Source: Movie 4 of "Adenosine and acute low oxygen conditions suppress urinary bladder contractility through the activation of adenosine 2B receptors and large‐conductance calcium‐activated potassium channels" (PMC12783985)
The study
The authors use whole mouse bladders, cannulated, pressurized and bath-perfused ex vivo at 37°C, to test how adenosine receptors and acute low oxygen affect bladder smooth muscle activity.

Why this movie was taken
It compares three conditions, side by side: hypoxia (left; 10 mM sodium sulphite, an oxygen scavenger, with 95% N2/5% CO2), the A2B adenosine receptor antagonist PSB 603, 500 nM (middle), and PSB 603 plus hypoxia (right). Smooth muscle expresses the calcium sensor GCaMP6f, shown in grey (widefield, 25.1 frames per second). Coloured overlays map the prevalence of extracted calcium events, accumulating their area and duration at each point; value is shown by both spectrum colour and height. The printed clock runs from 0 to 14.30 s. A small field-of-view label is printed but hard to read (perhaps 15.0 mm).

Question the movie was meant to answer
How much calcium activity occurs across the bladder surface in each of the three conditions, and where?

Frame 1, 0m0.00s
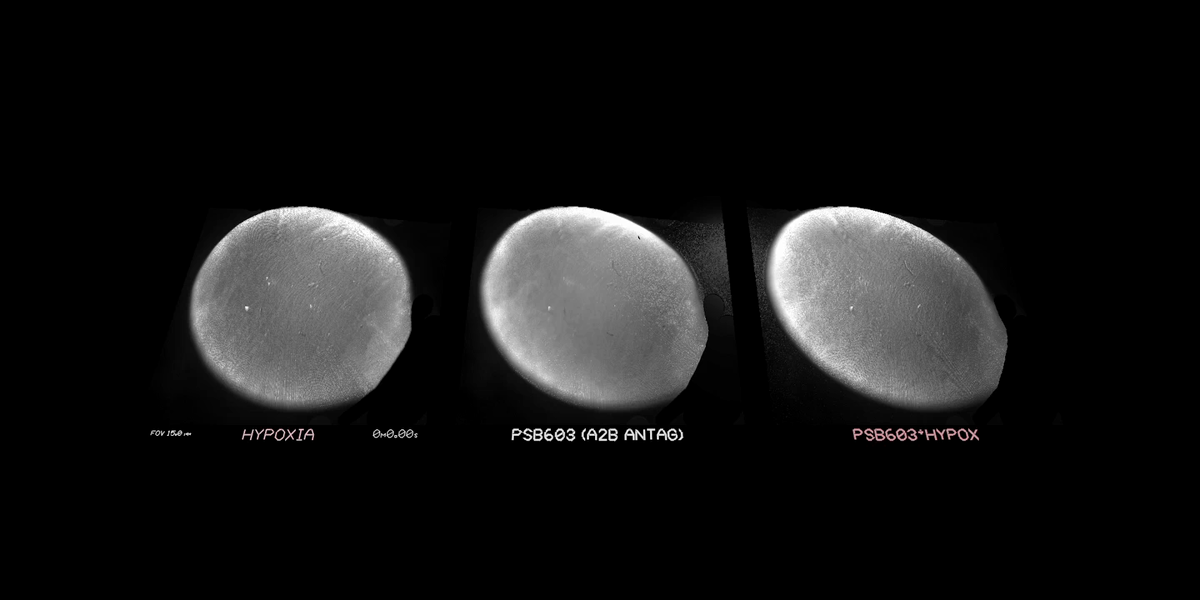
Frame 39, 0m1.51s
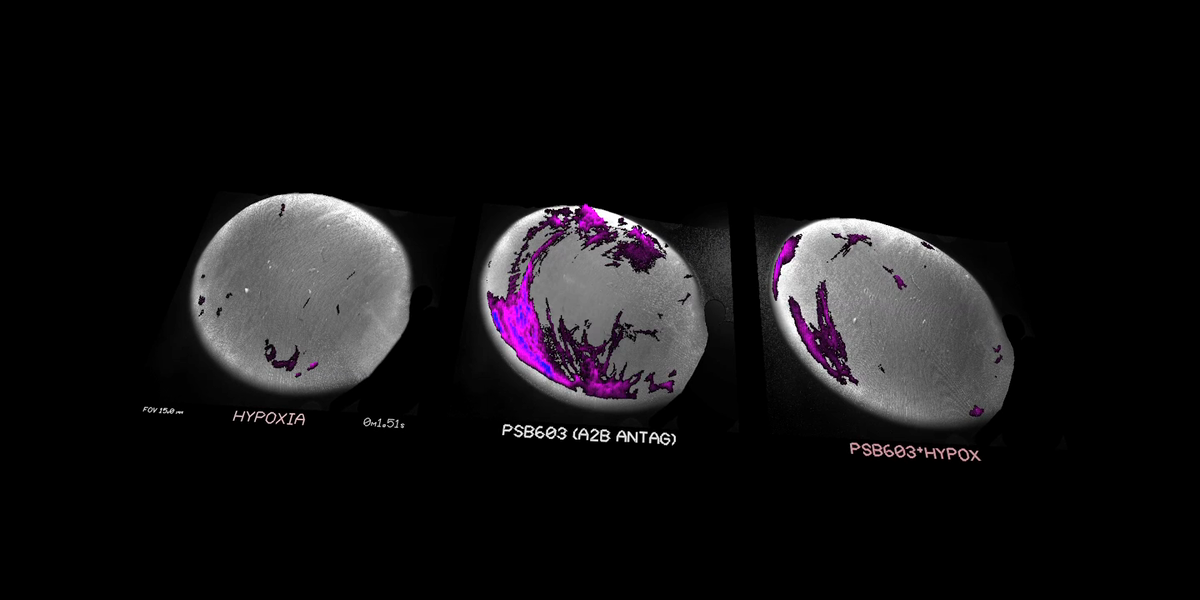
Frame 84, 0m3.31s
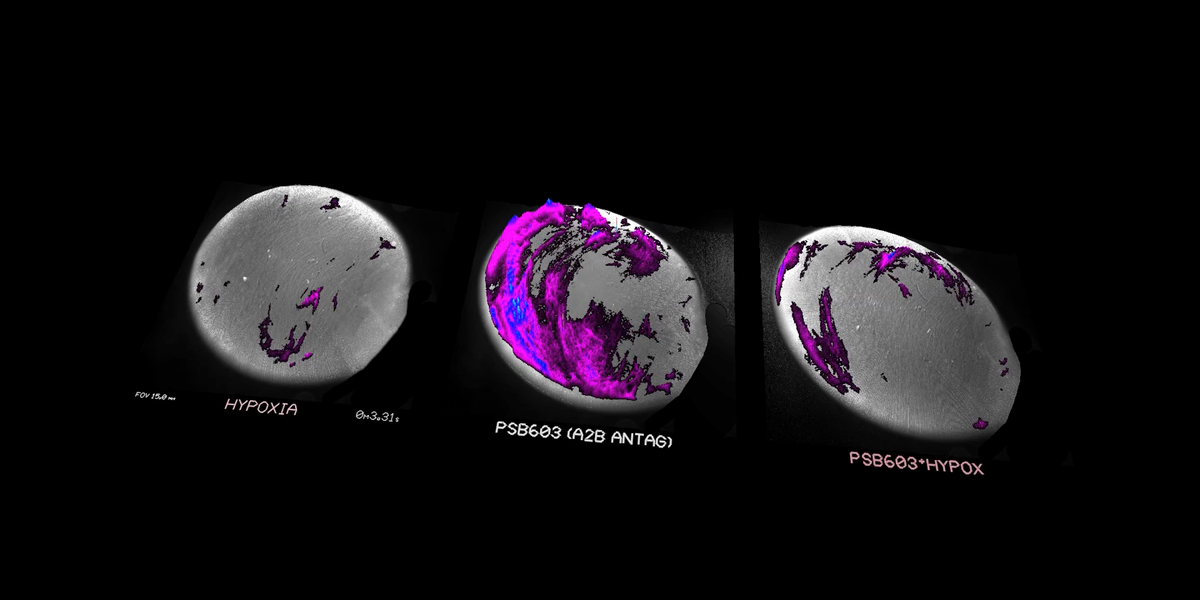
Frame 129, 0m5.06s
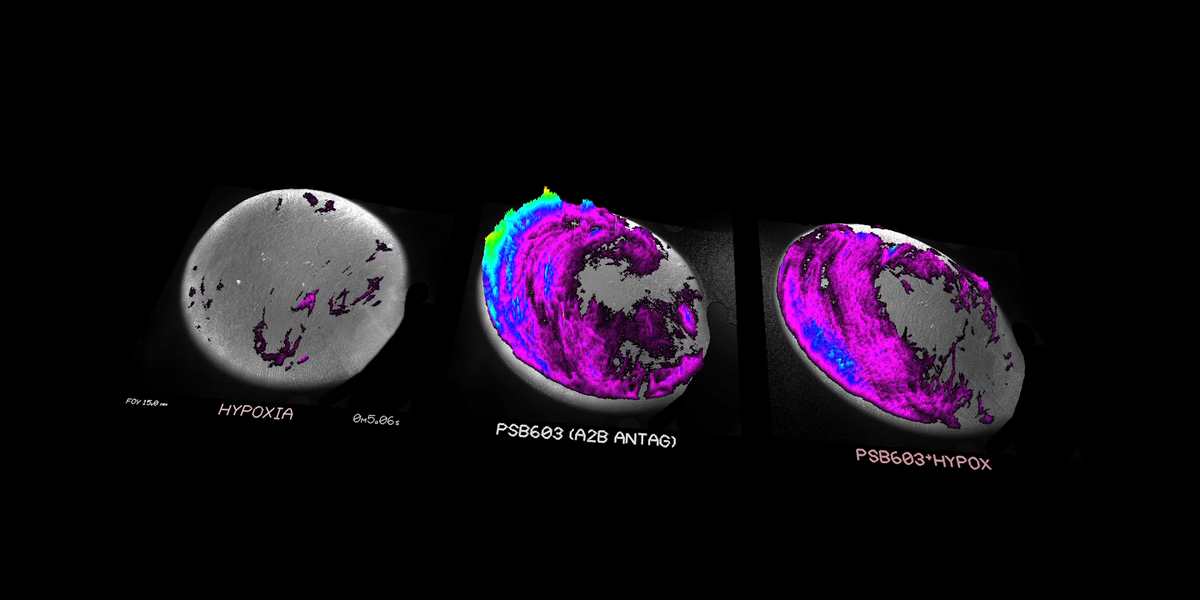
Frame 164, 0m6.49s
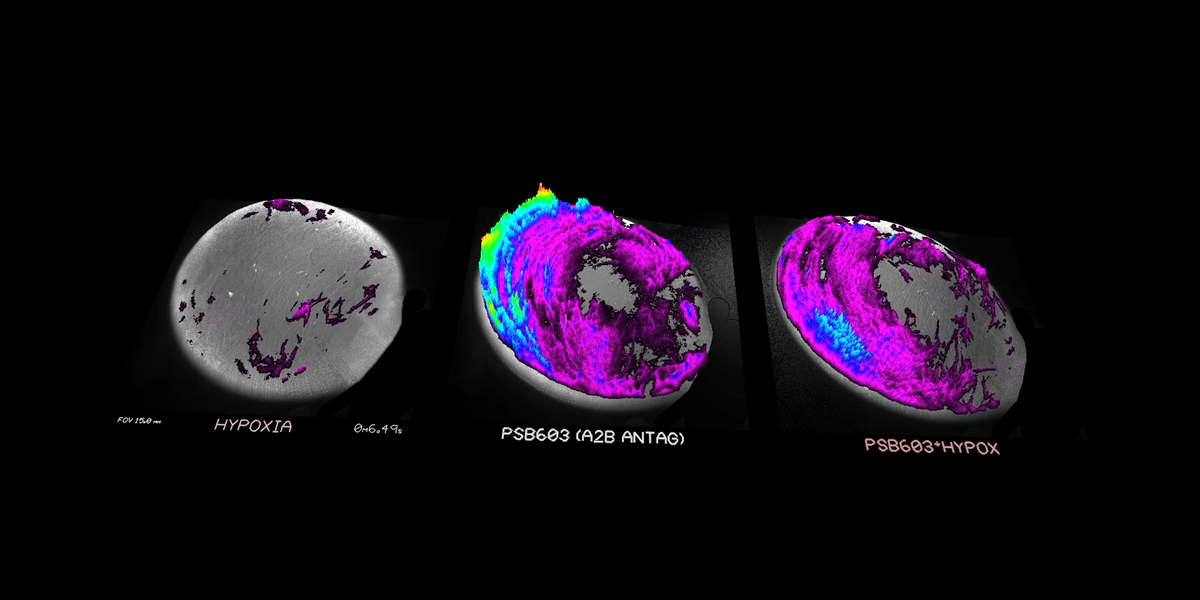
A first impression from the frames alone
A small, persistently active marginal focus precedes wall-wide recruitment and then goes quiet. A patch appears at this site by about 1.6 s and becomes the highest point on the upper margin by 3.3 s, while the older flank strips stay level. From about 3.6 s, long tracts extend from muscle close to this focus. Once the tracts fill, the focus gains little. This could be a start site that needs about 2 s of local firing before it overcomes the electrical load of its neighbours, followed by refractoriness. However, some tracts begin as detached fragments, so the focus may only be near the true origin.

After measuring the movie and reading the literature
A bladder-edge spot flickers before muscle activity bursts
In one movie of a mouse bladder kept low in oxygen with one adenosine receptor blocked, a tiny spot at the edge fired shortly before two of three bursts of muscle activity, but the one burst start that could be mapped clearly began at several separate places and did not visibly spread from that spot.

What could not be tested comes first: there are no raw calcium traces, no ablation, only 14 s of an 80 s recording, one hemisphere and one bladder. Cause and mechanism are therefore untested.

The first reader proposed that a small marginal patch, under A2B block plus hypoxia, fires for about 2 s, recruits the wall, then becomes refractory. The overlay is a running total, so I registered the rotating view and read activity from its gain.

The patch is real. It appears at 1.6 s, is the highest upper-margin point by 3.3-3.4 s, and precedes a bout that reaches a quarter of its rise at 3.55 s. It gains almost nothing from 4.2 to 7.8 s. But it is not persistently active: a brief event at 1.6-2.1 s is followed by a weak episode, near silence and a stronger event from 3.0 s. Nor does it stay quiet, with further main peaks at 8.05 and 13.03 s. It was also the sixth of seven patches to appear.

It led 2 of 3 bouts, by about 0.5 and 1.0 s. In the third, which is cut off, the wall crossed threshold first. The focus tile leads most among tiles correlated with the wall, but several other marginal tiles lead too. Some less reliable regional onsets put other rim sites ahead, and the first focus event was followed by no bout for over a second. Three bouts are too few for firm statistics.

Leading is not starting. The first large new activity of bout 1 lies on the lower-left flank, 130 px away on a bladder about 240 px wide, with detached patches at 71 and 81 px. Of 1,590 pixels recruited before 3.8 s, 845 lie nearest the old flank strips and 93 nearest the focus. Onset barely follows distance from the focus. Bout 2 follows a short event, so a 2 s build-up is not required. Silence shared with the whole wall does not show refractoriness. Conduction in the masked rim or unseen half remains possible.

The paper reports regular, highly coincident bouts in this condition, and its review file shows variable waves from a relatively stable initiation site among others. Initiation centres were also described from movement in isolated rat bladder. I conclude that this is a modest instance of known multifocal, recurrent activity. What is left is an untested lead in 2 of 3 bouts.

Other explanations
1. The focus is a true start site that needs about 2 s of local firing to overcome the load of its neighbours, then becomes refractory. About 8%. For: it precedes 2 of 3 bouts and is silent from 4.2 to 7.8 s. Against: bout 2 follows a brief event, not 2 s of firing; before bout 1 firing was intermittent; early activity lies 70-130 px away; the whole wall is quiet at the same time, so focus silence does not show refractoriness. Load and refractoriness are untested.

2. The origin lies in the masked outer 5-10 degrees or the hidden hemisphere, and the focus is the edge of an event arriving there. About 22%. For: the leading tiles are mostly marginal; Methods mask the rim; the authors say they imaged one hemisphere. Against: not observable here.

3. Rendering or edge artefact (foreshortening, wall motion, thick rim). About 10%. For: it sits on the steep margin where Methods warn of edge brightness and contraction artefacts; colour-to-value conversion is non-linear. Against: discrete steps in hue; its first gain precedes the wall-wide bout. The grey underlay could not be used as an independent check.

4. Coincidence among several active patches. Not separated from the best explanation with three bouts.

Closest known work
Nearest: PMC12783985 (source; opened with its review file): same preparation, recurrent bouts, a stable start site alongside several others. What is left as new: one marginal spot under A2B block plus hypoxia that led 2 of 3 bouts without visible spread; no lead time is given there.
PMC6335571 (opened): isolated whole rat bladder; movement initiation centres at dome and base, spreading longitudinally, plus focal non-propagating contractions. Differs: wall movement, not calcium; no leading spot in the parts read.
PMC13134435 (review; opened): spontaneous detrusor activity is myogenic, with action potentials spreading between cells by gap junctions. Differs: no whole-organ focus in the parts read.
PMC6158746 and PMC10511590 (not opened; abstracts): syncytium modelling and the PRIM imaging system. Background only.

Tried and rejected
Grey underlay as raw calcium: rejected, it appears static apart from pixels near growing overlay. Fixed-window tracking of the focus: its apparent fall after 4.5 s was spike displacement by growing height and view tilt; replaced by a window following the focus, and hue. Broad-window hue trace: too noisy after 6.5 s. Radial spread from the focus: rejected (Spearman 0.12). Regional threshold onsets in a check: judged unreliable and not used for the conclusion, but some put other rim sites ahead of the focus. Comparison of the same spot across panels: not done.

